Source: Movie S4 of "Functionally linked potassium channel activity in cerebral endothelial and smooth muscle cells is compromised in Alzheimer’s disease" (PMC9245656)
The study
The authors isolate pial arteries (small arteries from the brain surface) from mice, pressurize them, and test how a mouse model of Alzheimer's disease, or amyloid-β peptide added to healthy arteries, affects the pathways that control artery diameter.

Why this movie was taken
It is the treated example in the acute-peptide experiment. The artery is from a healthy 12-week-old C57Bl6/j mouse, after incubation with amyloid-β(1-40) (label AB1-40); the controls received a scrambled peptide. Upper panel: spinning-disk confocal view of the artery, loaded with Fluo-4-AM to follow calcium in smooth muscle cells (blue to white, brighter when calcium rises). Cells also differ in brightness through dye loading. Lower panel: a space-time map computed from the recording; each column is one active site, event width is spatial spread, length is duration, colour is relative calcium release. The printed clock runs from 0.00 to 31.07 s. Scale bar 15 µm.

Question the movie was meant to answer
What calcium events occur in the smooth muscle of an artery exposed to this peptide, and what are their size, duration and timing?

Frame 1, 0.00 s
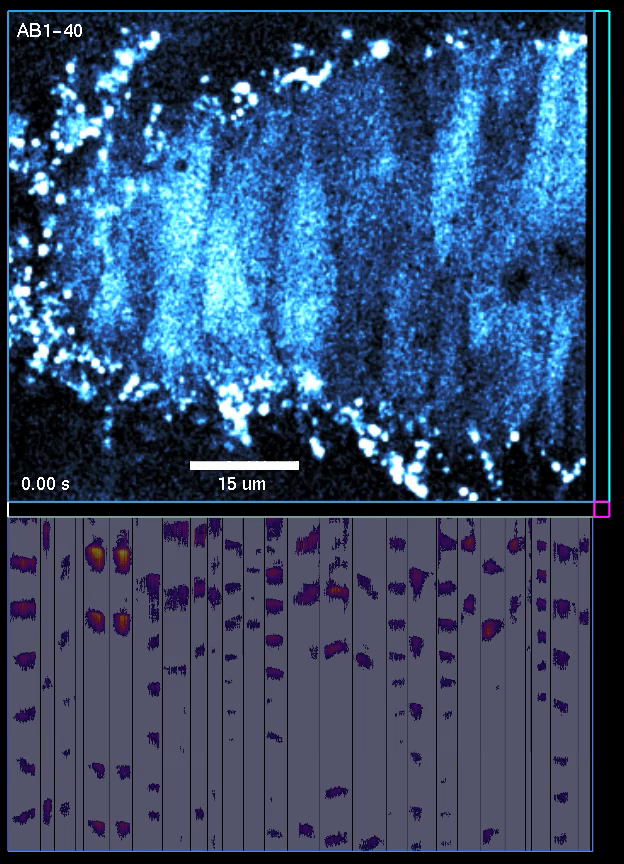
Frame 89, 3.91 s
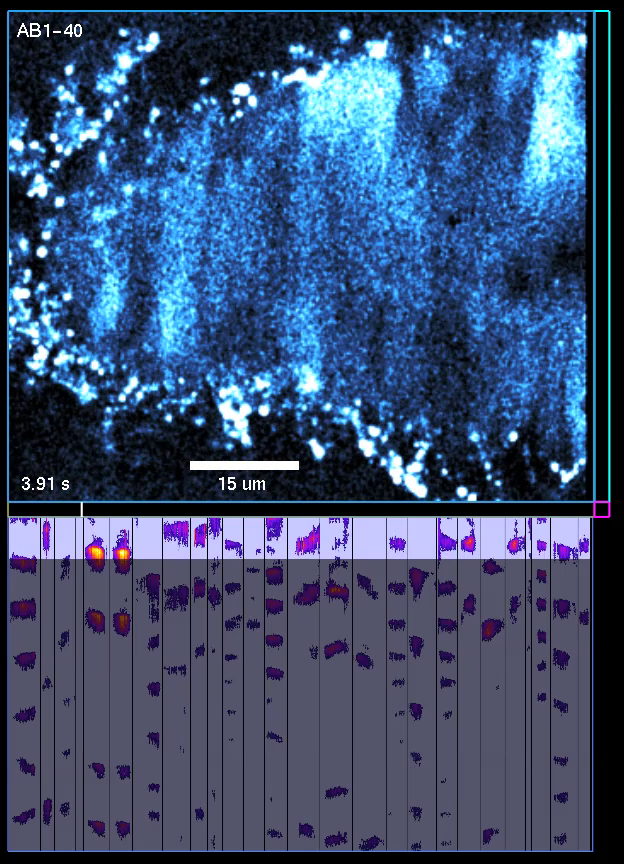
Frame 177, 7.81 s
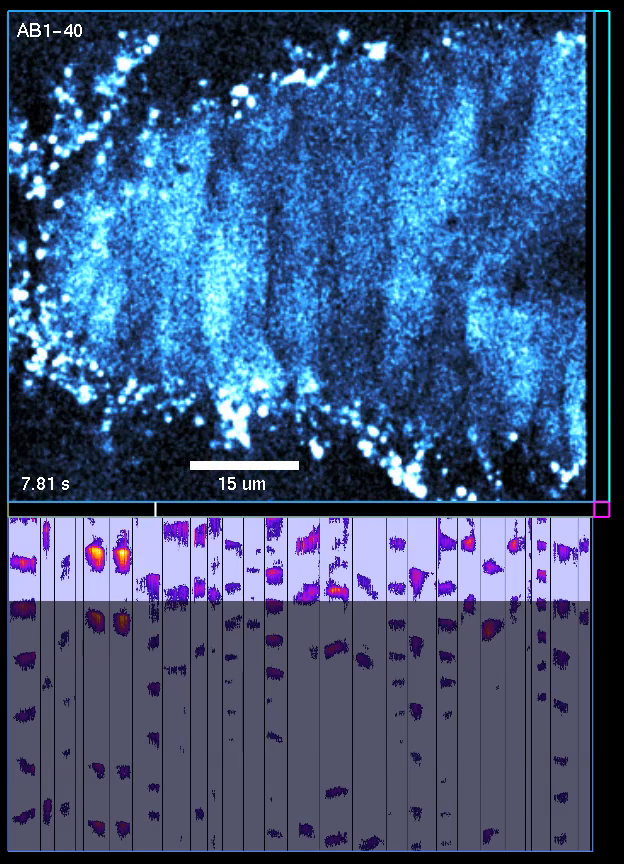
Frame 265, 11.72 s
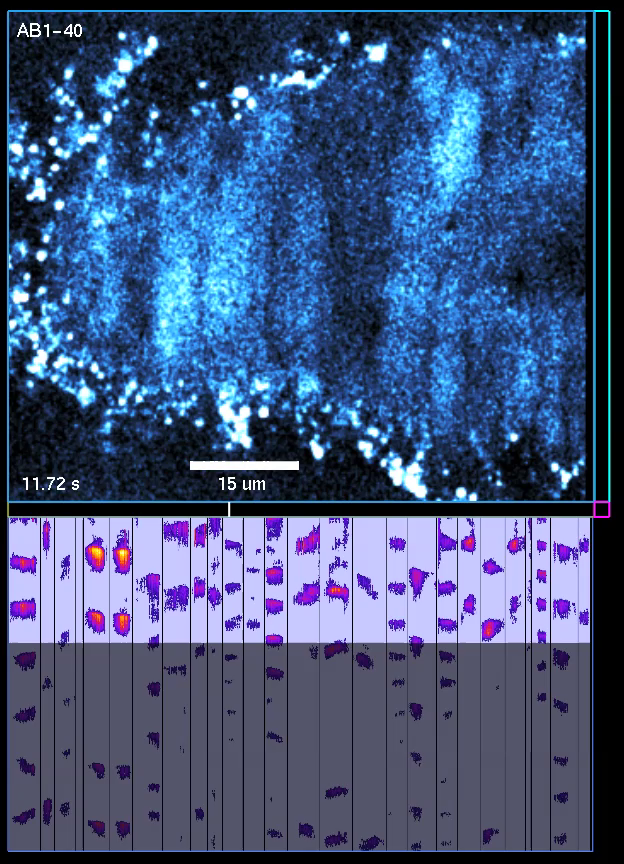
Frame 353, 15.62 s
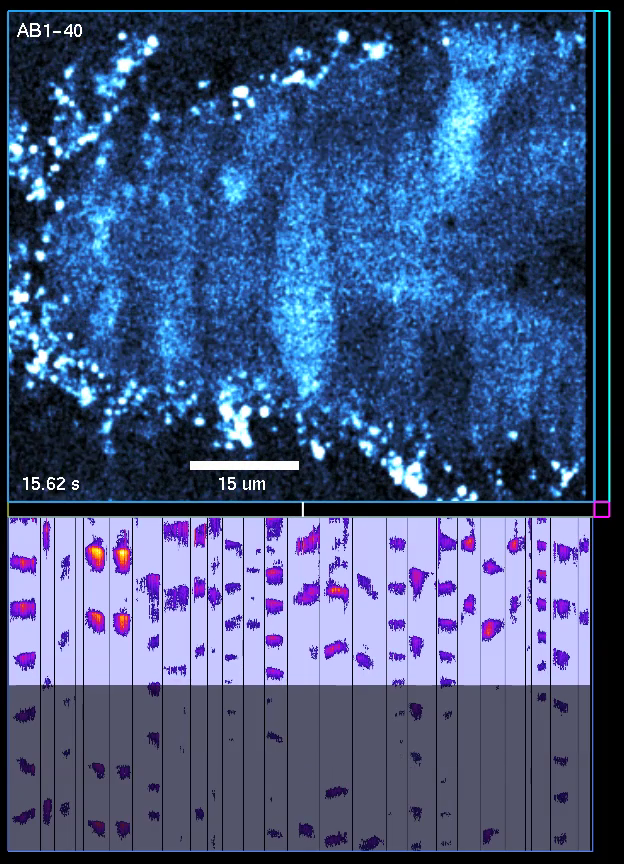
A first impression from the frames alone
The spindle's cycle shortens until it runs at its neighbour's period, as if entrained. Seen: map rows that fit the central spindle fall near 2.4, 6.6, 10.0, 12.9, 15.4 and 18.2 s, and frames show later firings near 21.2, 24.3, 27.4 and 30.4 s. Intervals therefore start at about 4.2 and 3.4 s and settle near 2.4-3.1 s. The neighbour stays close to 3 s from about 5.3 s onward. The lag behind the neighbour goes from 1.2-1.8 s in the early cycles to mostly 0.8-1.2 s, and the order never flips in nine cycles. Established: smooth muscle cells can be coupled through gap junctions, by current, calcium or IP3. Inference: converging periods with bounded lag is what weak coupling of two calcium oscillators would give. Two independent cells with similar periods would be expected to drift apart eventually, though nine cycles is short.

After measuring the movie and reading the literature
Neighbouring artery muscle cells: entrainment not shown
In one brain artery treated with amyloid peptide, two touching muscle cells both pulse with calcium about every three seconds, but the apparent settling of one onto the other's rhythm is not statistically detectable in one pair over nine cycles, and the recording is too short to show or exclude coupling.

What decides this claim cannot be run here: minutes of recording, many pairs, and gap-junction block. The evidence is one pair of cells over nine cycles in 1 of 4 movies; 0 of 3 others hold a comparable pair.

Seen: the spindle gives ten calcium pulses and its left neighbour nine, at the reader's times to about 0.2 s. After the first cycles both average 3.0 s, and in 9 of 9 cycles the spindle follows by 0.8-1.9 s. Because that lag is near half a cycle, the cells alternate and neither is clearly the leader.

Not established: progressive settling. The spindle has long cycles of 4.1 and 3.4 s, then varies around 3 s. The trend is not significant (p 0.20) and vanishes after those two. The movie opens on the tail of an earlier pulse the reader did not count. I cannot place it exactly; for peaks from 0 to 1.5 s before the start, the trend has p between 0.75 and 0.066. Four of five other cells tested shorten too. The lag has no significant trend.

Does bounded lag imply coupling? Not at this length. Independent oscillators of equal period keep order for nine cycles in 74% of simulations, and lag scatter equals that of shuffled or resampled trains. But these tests are weak: they recognise two regions of one cell as locked (p 0.012), yet have 5-19% power for weak coupling. They do not exclude it.

Measurements against my reading: the spindle and its two neighbours are the three fastest of 14 regions and lie side by side (chance 0.083). The right neighbour, which I first took as an uncoupled control because it drifts through the spindle's cycle, fires within 0.4 s of the spindle or left neighbour in 10 of 12 events, against 5.9 expected (p 0.016, post hoc). Local coupling, optical bleed or chance could do this.

The paper reports regular repetitive waves and plots this artery in Fig. 5B; I found no timing between cells in the text and figures examined. Fig. 2 marks similar trains in an APP23 artery. Nearest opened work describes waves in adjacent cells as asynchronous; weak coupling is an established modelling assumption.

Verdict: two real ~3 s oscillators side by side; convergence not detectable, entrainment undecided. Independent oscillators about 50%, weak local coupling about 30%.

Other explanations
1. Weak local coupling (S-N near antiphase, R joining either) ~30% (inference). For: the three adjacent fast cells, R's 10-of-12 coincidence, phase resultant 0.80-0.83, and a negative though non-significant relation of lag to S's next interval (rho -0.26 to -0.50). Against: N-S locking gives surrogate p 0.07 one way and 0.46 the other, among 151 directed pairs; non-adjacent E/H and T1/D score as high on 4-5 events; R has 12 events to S's 10, takes phases all round S's cycle (resultant 0.26), and its coincidence with S alone (6 of 12, p 0.09) or N alone (4 of 12, p 0.31) is not significant.
2. Shared drift (store load, warming) shortens cycles in many cells ~12%. For: 4 of 5 other cells. Against: D does not; S amplitude does not predict the next interval (rho 0.32, p 0.40).
3. Optical bleed between touching cells ~8%. For: N's bottom strip is irregular late; S explains 26% of R's variance after 12 s with N, so R is not a clean control. Against: R falls by 31 grey levels during S's 6.48 s event and S and N explain only 9% of R overall; the N strip far from S keeps the ~3 s train.
4. Repeated frames: excluded; one near-duplicate pair, at the start.

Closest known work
Nearest opened: PMC10663617 - waves in pressurized mouse mesenteric arteries, scored in 10 adjacent cells and described as asynchronous. Same kind of event and view; no phase analysis, no amyloid, mesenteric not pial.
PMC9245656 (opened; source): same data and regular waves; no pair timing.
PMC6220094 (opened in part; model): says smooth muscle cells are weakly coupled by Ca2+, IP3 and voltage; cites Jacobsen et al. 2008 on heterogeneity and weak coupling (title only, not opened). Same mechanism in theory.
PMC4188025 (opened in part): synchronous oscillations in conscious mouse ear arterioles against asynchronous waves in isolated arteries. Differs: vessel-wide synchrony.
PMC13198173 (opened in part; review): synchrony across muscle cells is lost on bestrophin-3 knockdown.
PMC5582259 (opened in part): wave frequency only.
Left as new: nothing demonstrated; only a hypothesis that peptide-driven oscillators couple locally.

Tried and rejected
Peak versus half-rise timing and cell thirds: same trains in S, degraded in N's bottom strip. All-pairs phase locking, 151 directed pairs: short trains score high, uninformative. Interval shuffle: about 5% power. Restoring slope: 19% power. Amplitude-interval relation: not significant. R as an uncoupled control: withdrawn, because it coincides with S or N in 10 of 12 events and may carry some bleed. Exact placement of the pre-movie event: strips and alignments disagree, kept only as 'before 0 s'. Paired oscillators in S1-S3: 0 of 3. Nine literature searches found no report of phase-locked wave pairs under amyloid. Corrections to the first version: pair count 151, not about 90; nine searches, not ten.

